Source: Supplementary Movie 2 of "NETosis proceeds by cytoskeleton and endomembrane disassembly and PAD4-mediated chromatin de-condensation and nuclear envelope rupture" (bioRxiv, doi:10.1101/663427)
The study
The authors use live microscopy of mouse and human blood neutrophils and of HL-60 cells differentiated into neutrophil-like cells (dHL-60) to study NETosis, the process by which stimulated neutrophils expel their DNA as extracellular traps. They follow organelles and the cytoskeleton and test the role of the enzyme PAD4.

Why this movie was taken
It is part of the basic description of stimulated cells. A dHL-60 cell is shown in three panels: left, DIC; centre, CAAX-mApple, a plasma membrane marker (grey); right, histone H1-mEmerald, a chromatin marker (green), with SiR-DNA, a DNA stain (red); overlap looks yellow. DIC and spinning-disk confocal images were taken every 1 min. The printed clock runs from -42 to 78 min; its zero is a cell event chosen by the authors, not the drug addition. The calcium ionophore ionomycin (4 µM) is added when its label appears in the left panel. The focal plane is not stated. Scale bar 10 µm.

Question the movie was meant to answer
How do the cell's shape, plasma membrane, chromatin and DNA change, if at all, after ionomycin, and when?

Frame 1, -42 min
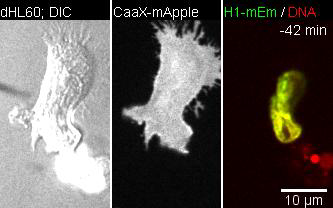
A dHL-60 cell is a neutrophil-like cell whose cortical actin and adhesions let it spread and crawl, while its lobed nucleus, enclosed by a flexible lamina, holds the chromatin. Ionomycin will carry calcium across its membranes and bypass receptor signalling. In neutrophils, high calcium is known to activate PAD4, which citrullinates histones and weakens their grip on DNA. The experiment asks whether, and in what order, the cortex, plasma membrane and chromatin then give way.

No ionomycin label has appeared, so this is the unstimulated cell. It is well spread and elongated, with a broad end fringed by fine projections and a narrower end drawn into spikes. The fringe could be filopodia at an advancing front or retraction fibres left by a withdrawing edge; one frame cannot settle that. CAAX-mApple outlines an apparently continuous cell margin. Histone H1 and SiR-DNA overlap in an elongated, bent nucleus with a sharp border, and the signal is strongest along the rim and in folds of one lobe, as expected for peripheral heterochromatin, so the chromatin is still packaged and confined. The neighbouring clump stains for DNA but lacks both expressed markers, so it is probably a dying non-expressing cell or its debris.

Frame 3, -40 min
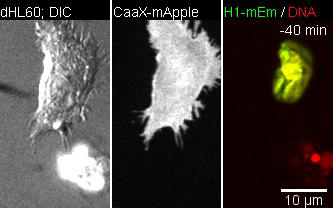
The unstimulated cell reverses its crawl, showing that its actomyosin cortex and adhesions are still working before ionomycin. At -41 min cell body and nucleus bunch toward the clump. A minute later the cell has pulled back, leaving a concave edge strung between thin retraction fibres, while membrane spreads over the ground the fringe occupied at the opposite end. That fringe was therefore probably retraction fibres from the earlier movement, though protruding filopodia remain possible. The side protrusion has also thinned to fine fibres.

The nucleus follows the body, shifting roughly 8 µm in the last minute and changing from a long, bent shape to a shorter, folded one. Such rapid reshaping fits a pliable neutrophil lamina pushed by cortical contraction. H1 and DNA stay together inside a sharp border, so this is deformation without chromatin release; brightness differences between lobes may reflect folding or focus. CAAX-mApple still outlines an apparently continuous cell margin.

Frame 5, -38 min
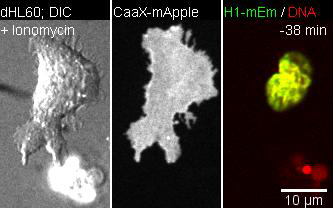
Ionomycin is now present, its label first appearing at -39 min, and the cell's earliest change is in shape. At -39 min DIC shows the cell body steeper and more domed, as if the cortex had contracted. By -38 min it looks flatter, and broad membrane lobes have filled in around the two retraction fibres nearest the clump, whose tips stay anchored. The opposite end also advances slightly behind a smoother edge. Ionophore calcium could drive the doming through calmodulin and myosin light-chain kinase, but this cell was already reversing and reshaping before the drug, so causation is unproven.

The field shifted at addition. Measured against the clump, the nucleus moved about 2–3 µm away from it, then partly back, becoming more compact and still lobed. Histone H1 and DNA still overlap inside a sharp border, so there is no visible decondensation or release. CAAX-mApple is dimmer, possibly from focus, but the main cell margin remains continuous.

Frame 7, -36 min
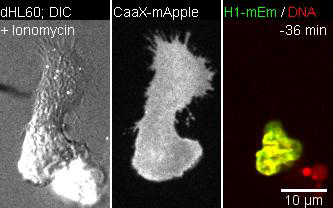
Three minutes into ionomycin, the cell still polarises and crawls. It reverses again, so the slight advance of the far end noted at -38 min did not last. At -37 min one of the two lobes nearest the clump swells into a rounded, smooth-edged protrusion joined to the body by a narrow neck. By -36 min it has broadened into a front against the clump, while the opposite end thins and trails retraction fibres. The smooth rounding suggests a pressure-driven bleb, though actin-driven spreading could follow or explain it. The second lobe is absorbed, and fine side fibres break into membrane puncta left outside the cell.

The nucleus travels about 14 µm, first stretching a narrow tongue through the neck, then regrouping as a compact, lobed body in the new front. Its dimness at -37 min probably reflects height or focus, since the signal recovers. Histone H1 and DNA remain together, and CAAX-mApple shows no gap in the main margin. Calcium entry has therefore not yet visibly stopped the motility machinery or loosened chromatin.

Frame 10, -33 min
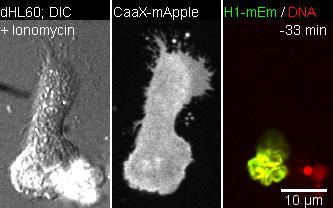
The cell is slowing, and its outline is becoming fixed even though its contents still move. The front creeps about 2–3 µm forward as its side lobe near the clump rounds back, while the thin side lamella at the rear keeps its spiky edge. The body now stands out from that lamella, suggesting cortical contraction over adhesions that have not released. Rear fibres break into CAAX-mApple beads, probably fragmented retraction fibres; calcium-driven microvesicle shedding is possible, but the main margin stays continuous. DIC texture coarsens, perhaps as organelles regroup.

The nucleus packs into a tight rosette of lobes with H1- and DNA-rich rims. A smooth, dim dome behind it lengthens to about 6 µm at -34 min, where DIC shows a matching arch, then shortens and widens. It is probably a mobile lobe above or below the focal plane; a bulge of less dense chromatin remains possible. Its bounded shape argues against free release, and lasting decondensation is not established.

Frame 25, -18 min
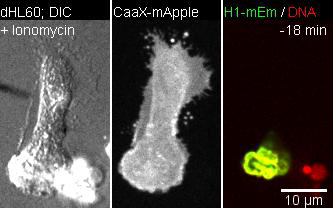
The cell has stopped travelling: its outer footprint holds for 15 minutes while the thick body draws in from it. From about -23 min the body narrows beside the neck and leaves a thin, CAAX-mApple-positive sheet whose edge stays anchored. By -18 min the rear body has also pulled in from its spiky margin. This fits cortical tension, or loss of volume, acting against adhesions that do not release; failing actin turnover could explain the lack of new protrusion, but actin is not labelled. Bright membrane spots near the neck and over the front may be folds or internalised vesicles. A few dots outside the neck keep shedding possible, yet the main margin is unbroken.

The dim nuclear dome, still matched by a DIC arch at -30 min, fades and shrinks to a small cone, which favours a mobile lobe over lasting decondensation. The rosette simplifies into fewer, broader loops, but histone H1 and DNA still overlap along sharp rims. About 21 minutes into ionomycin, chromatin remains packaged and confined.

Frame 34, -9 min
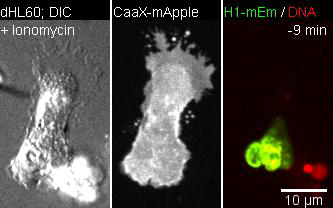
About 30 minutes into ionomycin, the nucleus starts to remodel while the cell keeps contracting inside an anchored footprint. The long chromatin loops hold until about -12 min; by -9 min one has rounded into a separate lobe, matched by a ring in DIC, and the darker interiors have partly filled. Histone H1 now looks stronger relative to SiR-DNA. This could be early loosening of peripheral chromatin, perhaps through PAD4, but lobe rotation or focus could do the same. The dim H1-rich cone regrows from about -12 min, so its earlier shrinkage no longer weighs against decondensation. It stays bounded, with no clear release.

The thick body withdraws roughly another 3 µm from the rear, leaving a wider thin sheet whose spiky edge erodes, and the front's rim recedes and notches. A brief side lamella at -16 to -15 min shows limited local protrusion persists. CAAX-mApple shows no breach; the dots beside the neck stay fixed, suggesting stuck remnants rather than ongoing shedding.

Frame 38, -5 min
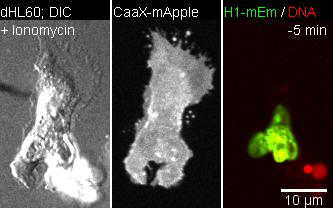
The cell loses its broad front: its centre pulls back toward the body while two side arms stay attached. The notch seen earlier deepens quickly by -7 min into a cleft about 5 µm deep, crossed by thin membrane strands. DIC hollows at the same place, so this is cortical retraction between remaining adhesions, not a tear in the membrane. The body tapers toward the rear, and CAAX-mApple fills spaces between its spikes, so the footprint is less fixed than I described; contraction at the front may be squeezing cytoplasm rearward.

The nucleus follows, drawing back 1–2 µm from the front. Its dim cone becomes a rounded, distinct lobe extending about 3 µm farther rearward, which favours a mobile lobe shifting through focus. The side lobe changes from a bright-rimmed ring to a dimmer, evenly filled body, as loosening peripheral chromatin would, though tilt could mimic this. Histone H1 and DNA remain together and confined; citrullination is not tested here.

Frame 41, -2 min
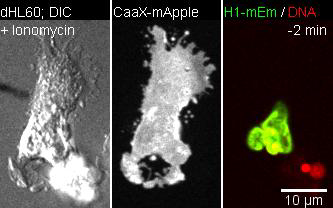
The cell is abandoning its front: the body keeps pulling rearward while the old edge stays stuck to the substrate. The cleft closes at its mouth by -4 min as the arm tips meet, then widens into an opening about 7–8 µm across, crossed by fine strands. DIC shows the body ending in an arch behind it, so this is probably bare substrate inside an adherent rim. The rim's membrane becomes bright and knobbly, perhaps as unsupported retraction remnants bead up; calcium-driven vesiculation or loss of cortical actin could contribute. The body's margin shows no breach. The rear body spreads and flattens over its thin sheet, whose edge erodes into deeper spikes, consistent with cytoplasm shifting rearward.

The nucleus retreats another 1.5 µm or so and becomes more triangular. Its side lobe regains a bright rim and textured interior, so its earlier even filling was probably tilt or focus and not lasting loosening. Histone H1 and DNA remain confined about 37 minutes into ionomycin.

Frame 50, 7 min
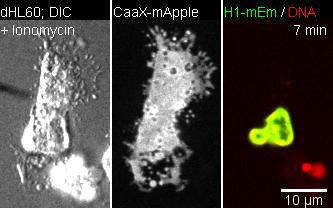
The cell bursts into surface protrusion about 39 minutes into ionomycin, then sheds its surface as microvesicles. By 0 min, smooth fingers and bleb-like lobes ring the body; those beside the nucleus round up and are gone by 4 min, while spikes elsewhere pinch into CAAX-mApple beads that remain as separate vesicles on the substrate. In this kind of experiment microvesicle shedding is the first NETosis event seen by DIC, and in actin-labelled cells it always follows actin disassembly (PMC7502743). Weakened membrane-cortex attachment, perhaps through calcium-driven actin severing, would therefore explain it here, though actin is not labelled. From 1–2 min, round CAAX-poor spots multiply, probably vacuoles pressing on the membrane or gaps under the cell. DIC shows the thick body drawing into a steep, smooth-sided wedge.

The nucleus remodels in step: by 2 min its folds merge into a smooth triangular body and a round side lobe, each with a thick rim and a reduced hollow. Unlike earlier fluctuations, this persists. It suggests relaxing lamina folds and redistributing chromatin, possibly early decondensation, but there is no swelling. Histone H1 and DNA remain confined.

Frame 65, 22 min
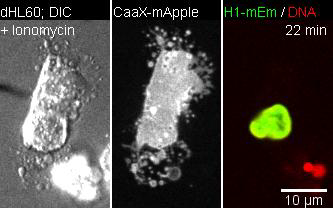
The nucleus loses its lobes and its chromatin spreads evenly inside it, about an hour into ionomycin. The side lobe is drawn into the main body from about 10 min as its neck widens, and its small hollow is gone by 20–22 min. The larger hollow fades as the peripheral rim evens out, leaving a smooth, bean-shaped nucleus. This sustained change strengthens the case for chromatin decondensation, with relaxing lamina or lost cytoskeletal constraint allowing the rounding; PAD4 is a plausible but untested driver. The nuclear outline has not enlarged, and histone H1 and DNA remain together inside a sharp border, so there is no visible release.

The abandoned front breaks up mostly between 10 and 14 min: its CAAX-mApple rim becomes separate vesicles, one swelling to nearly 3 µm, while the body's edge behind it smooths. Spikes elsewhere also become beads, consistent with lost actin support and calcium-driven shedding. Most CAAX-poor spots disappear, so they were reversible vacuoles or adhesion gaps, not lasting ruptures. The main margin stays continuous.

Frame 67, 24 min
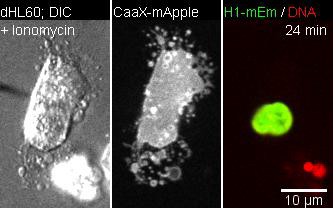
The nucleus rounds abruptly between 23 and 24 min, as if a mechanical constraint on it had been released. After little change in the first minute, its flattened flank bulges outward, its shallow indentation softens and its front-facing edge draws back nearly 1 µm, leaving a broad oval. In the same minute, the steep DIC arch that set off the nuclear region merges into a smoother, more continuous body. The body may have relaxed around the nucleus as the cytoskeleton weakened, or the nucleus may have rounded from within as its lamina softened. In this study, stabilising actin or microtubules did not change the share of cells that rounded their nuclei, which favours a change in the nucleus itself.

The remaining darker hollow breaks into small, faint patches as H1 and DNA spread more evenly, extending the case for decondensation. The projected nucleus has not grown, so rounding and redistribution still outweigh swelling. Its edge facing the flank looks slightly softer, which may reflect movement or tilt; histone H1 and DNA remain confined.

The CAAX-mApple footprint and shed vesicles hardly change, so the adherent membrane stays in place while the body reshapes above it.

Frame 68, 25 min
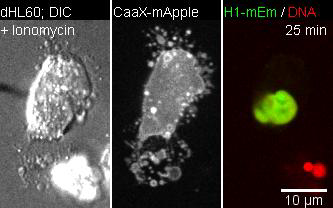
The nucleus probably begins to lose containment between 24 and 25 min, about 64 minutes into ionomycin. One flank dims, its edge blurs and histone H1 weakens there relative to SiR-DNA, while a rounded, H1-rich lobe bulges beside it. A very faint H1 haze also appears rearward of the nucleus, filling an area that matches the cell body, without a measurable rise in DNA there. Together these suggest a local rupture of the lamina and envelope that lets some H1 into the cytoplasm ahead of most of the DNA. Tilt could explain the dim flank but less easily the distant haze. Most chromatin remains in the nucleus.

The cell body rounds up simultaneously: DIC shows it shorter and broader toward the rear, its front-facing edge withdrawing about 2–3 µm and the nucleus moving similarly. The CAAX-mApple edge retracts there too, so the adherent membrane is no longer staying in place. The footprint also loses nearly a third of its signal in this minute while the shed vesicles beside it lose only a few per cent. Focus or bleaching would dim both, so the cell is probably lifting its membrane off the substrate or leaking unanchored marker through a permeable membrane. The thin rim shows no clear breach, and the haze stays inside the cell.

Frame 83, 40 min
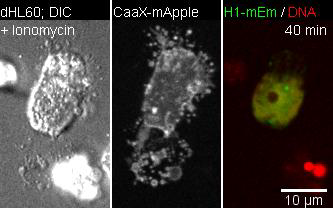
The nucleus loses containment and its chromatin spreads into the cell body, from about 64 to 73 minutes into ionomycin. Between 25 and 27 min the compact H1–DNA signal dims sharply before its outline grows much; the projected area then rises from about 57 to 102 µm², a 1.8-fold increase complete by 34 min, and holds to 40 min. The chromatin now follows the front-facing end of the DIC body, while its rearward edge frays into faint, streaky material. Tilt cannot explain this lasting change, so envelope and lamina rupture with decondensation is the best reading, though neither structure is labelled; in other dHL-60 cells of this study the Lap2β-marked envelope opens in gaps as DNA escapes. Histone H1 falls more than SiR-DNA during the dimming, as if some leaked away. From 28 min SiR-DNA regains about a quarter while H1 changes little, so better dye access is likely. A 2 µm void, visible from 26 min, probably marks a vacuole or organelle cluster that excludes chromatin.

The CAAX-mApple footprint falls by 27 min to about two fifths of its level at 24 min, while nearby shed vesicles barely fade. This points to detachment or a leaky plasma membrane, and DIC contrast in the body falls as well. In another dHL-60 cell of this study such a contrast loss, labelled membrane permeabilisation, came before chromatin spread. A ring-like bleb balloons from the flank by 26–28 min. No bulk DNA lies outside the cell, so this remains intracellular release.

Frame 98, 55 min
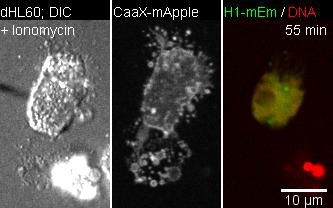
The cell enters a slow phase after its nuclear rupture: about 94 minutes into ionomycin, the chromatin is still held inside the cell body, keeping nearly the same outline and area. Its rearward edge frays into faint streaks whose DNA signal slowly rises, as if loosened strands were working between granules and organelles, or along leftover cytoskeleton. Histone H1 falls only about 5% while SiR-DNA gains about 14%, so the changing ratio reflects mainly more bound dye, as expected if open chromatin becomes more accessible, with little H1 loss.

The void stays a little over 2 µm until about 42 min. Within a minute or two a paler region opens on one side of it, making a lopsided void about 3.5 µm across, and by 53–55 min the original dark core has partly filled in, leaving a paler void. A second swelling vacuole beside the first, or chromatin moving over the first, fits this better than a fixed organelle cluster; a focal shift could contribute.

On the flank beside the chromatin, the ring-like bleb blurs, is distinct again at 45 min with smaller blebs at its base, and then persists with small changes in shape, probably where the membrane has lost cortical support and water enters. CAAX-mApple still traces most of the margin, and neither H1 nor DNA fills the blebs, so expulsion has not visibly begun. Permeability remains untested.

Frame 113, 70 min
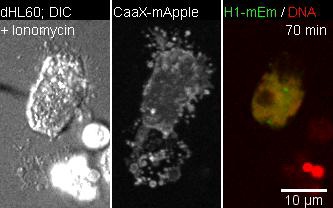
The cell stays in its post-rupture holding state: about 109 minutes into ionomycin, the chromatin still fills the same part of the body and has not been expelled. Histone H1 and DNA keep nearly the same outline, and the rearward streaks persist without advancing visibly. Histone H1 now loses nearly a fifth of its signal while SiR-DNA stays level, so in this interval H1 loss or bleaching, more than dye gain, changes the ratio. The chromatin-free void darkens again and measures about 3.4 µm, so it is not expanding much further. If it is a vacuole, its swelling has nearly stopped, perhaps because the surrounding chromatin and granules confine it.

CAAX-mApple still traces most of the margin; its softer, dimmer look at 70 min also affects the shed vesicles, so bleaching or focus may explain it better than membrane loss. The flank blebs persist to 70 min with their outlines largely intact, so this weak patch of membrane is still holding.

A round cell appears at the edge from 57–58 min, lies over the body at 61 min and over the rear at 64–65 min, then moves down toward the blebbed flank. Jumps of many micrometres in a minute suggest loose drifting more than crawling, and more than one cell may be involved. Its faint DNA signal is its own, probably out of focus, and these contacts leave the host's chromatin and margin unchanged.

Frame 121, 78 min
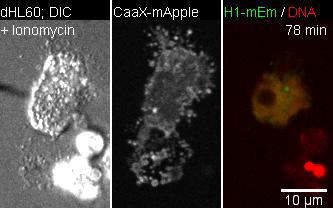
The cell's holding state ends about 114 minutes into ionomycin, when its blebbed flank changes abruptly, probably because the weakened membrane there gives way. The chromatin keeps its outline to 74 min; by 75 min it pushes out a blunt point, which broadens by 76 min and then holds, about 1.5–2 µm beyond the old chromatin edge. In the same minute the ring-like blebs, intact until 74 min, lose their outlines and are replaced by a paler sac. The tip passes the edge of the thick DIC body into the zone of CAAX-mApple beads, so this may be the start of expulsion. Chromatin filling a bleb remains possible, because no discrete membrane gap is resolved.

From 74 to 78 min histone H1 loses nearly a third of its signal and SiR-DNA about a fifth, far faster than the earlier H1 fading. Loss of unbound H1 and some DNA through a breach, or chromatin thinning as it spreads, would explain this, together with the fading of the rearward haze and the sharper rim of the 4 µm void. The shed CAAX-mApple vesicles dim only slightly, so a large focal shift is less likely.

The round neighbour comes closest to this flank at 73–74 min, then moves 2–3 µm away at 75 min, so it may have disturbed an already weakened membrane. Most chromatin is still within the cell body.

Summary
A dHL-60 cell crawls by actomyosin contraction and reversible adhesion, dragging a pliable lobed nucleus. Ionomycin, labelled from -39 min, lets calcium in. The cell still polarised and reversed at -37 to -36 min, then stopped travelling and contracted within adherent membrane. Between -9 and -2 min it abandoned its front.

Around 0 min fingers and blebs covered the surface, then broke into CAAX-mApple microvesicles over about 14 min, as expected if cortical support fails; in actin-labelled cells shedding always follows actin disassembly (PMC7502743). Meanwhile nuclear folds merged and chromatin evened out (2–22 min), and the nucleus rounded at 23–24 min without enlarging.

From 24 to 27 min the nucleus lost containment as the CAAX-mApple footprint lost over half its signal, and chromatin then spread into the cell body, its projected area growing about 1.8-fold by 34 min. It then stayed there, around a dark void, until 74 min. At 75–78 min a blunt chromatin point formed at the blebbed flank, possibly the start of expulsion. Calcium-activated PAD4 could drive the decondensation, but was not tested here.

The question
The movie answers this partly. The order is clear for this cell: motility stops (by -33 to -18 min), the front retracts (-9 to -2), the surface blebs and sheds microvesicles (0–14), the nucleus loses its lobes and rounds (2–24), the footprint dims and the nucleus fails (24–27), chromatin spreads through the cell body (to 34) and is held there (to 74). The -2, 25, 40 and 78 min frames show the main states.

Nuclear rupture is inferred, because the envelope and lamina are unlabelled, though Lap2β-labelled dHL-60 cells in the same study show the envelope opening as DNA escapes. Membrane leakiness at 24–27 min is likely but untested. Extracellular release is not established: the 75–78 min point may be chromatin in a bleb, and no membrane gap is resolved. One cell, already reshaping before treatment and without a vehicle control, cannot prove that ionomycin caused each step.

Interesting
1. Histone H1 and SiR-DNA part in stages. H1 drops more than DNA at 24–27 min and enters the cytoplasm as a haze without measurable DNA at first; from 28 to 55 min the ratio shifts mainly because SiR-DNA brightens; H1 then fades, and both drop at 75–78 min. PAD4 can citrullinate linker histone H1 (PMC8192683), so it may detach from loosened chromatin. I am fairly sure of the changes, less of their cause, and H1 was saturated before rupture. Bleaching controls, H1 FRAP, a tagged core histone and a membrane-impermeant DNA dye would test this.

2. Chromatin spreads around a round void of about 2 µm, visible from 26 min. A paler region opens beside it at about 43 min, making it about 3.5 µm, and the first dark core later fills in. It could be swelling vacuoles or an organelle cluster that excludes chromatin. The void is clear; its identity is a guess. Z-stacks with ER, lysosome and fluid-phase markers would test this.

3. The nucleus rounds at 23–24 min as the DIC body smooths, a minute before containment fails and the footprint dims. Shed vesicles keep their brightness, so bleaching or focus does not explain the dimming. Stabilising actin or microtubules did not change nuclear rounding in this study, while ionomycin-induced decondensation needs both PAD and calpain activity in human neutrophils (PMC6817590), so lamina weakening is the better candidate. The timing is good, but causation is uncertain. Imaging lamin B1 and a cytosolic protein every few seconds, with PAD4 or calpain inhibitors, would test it.

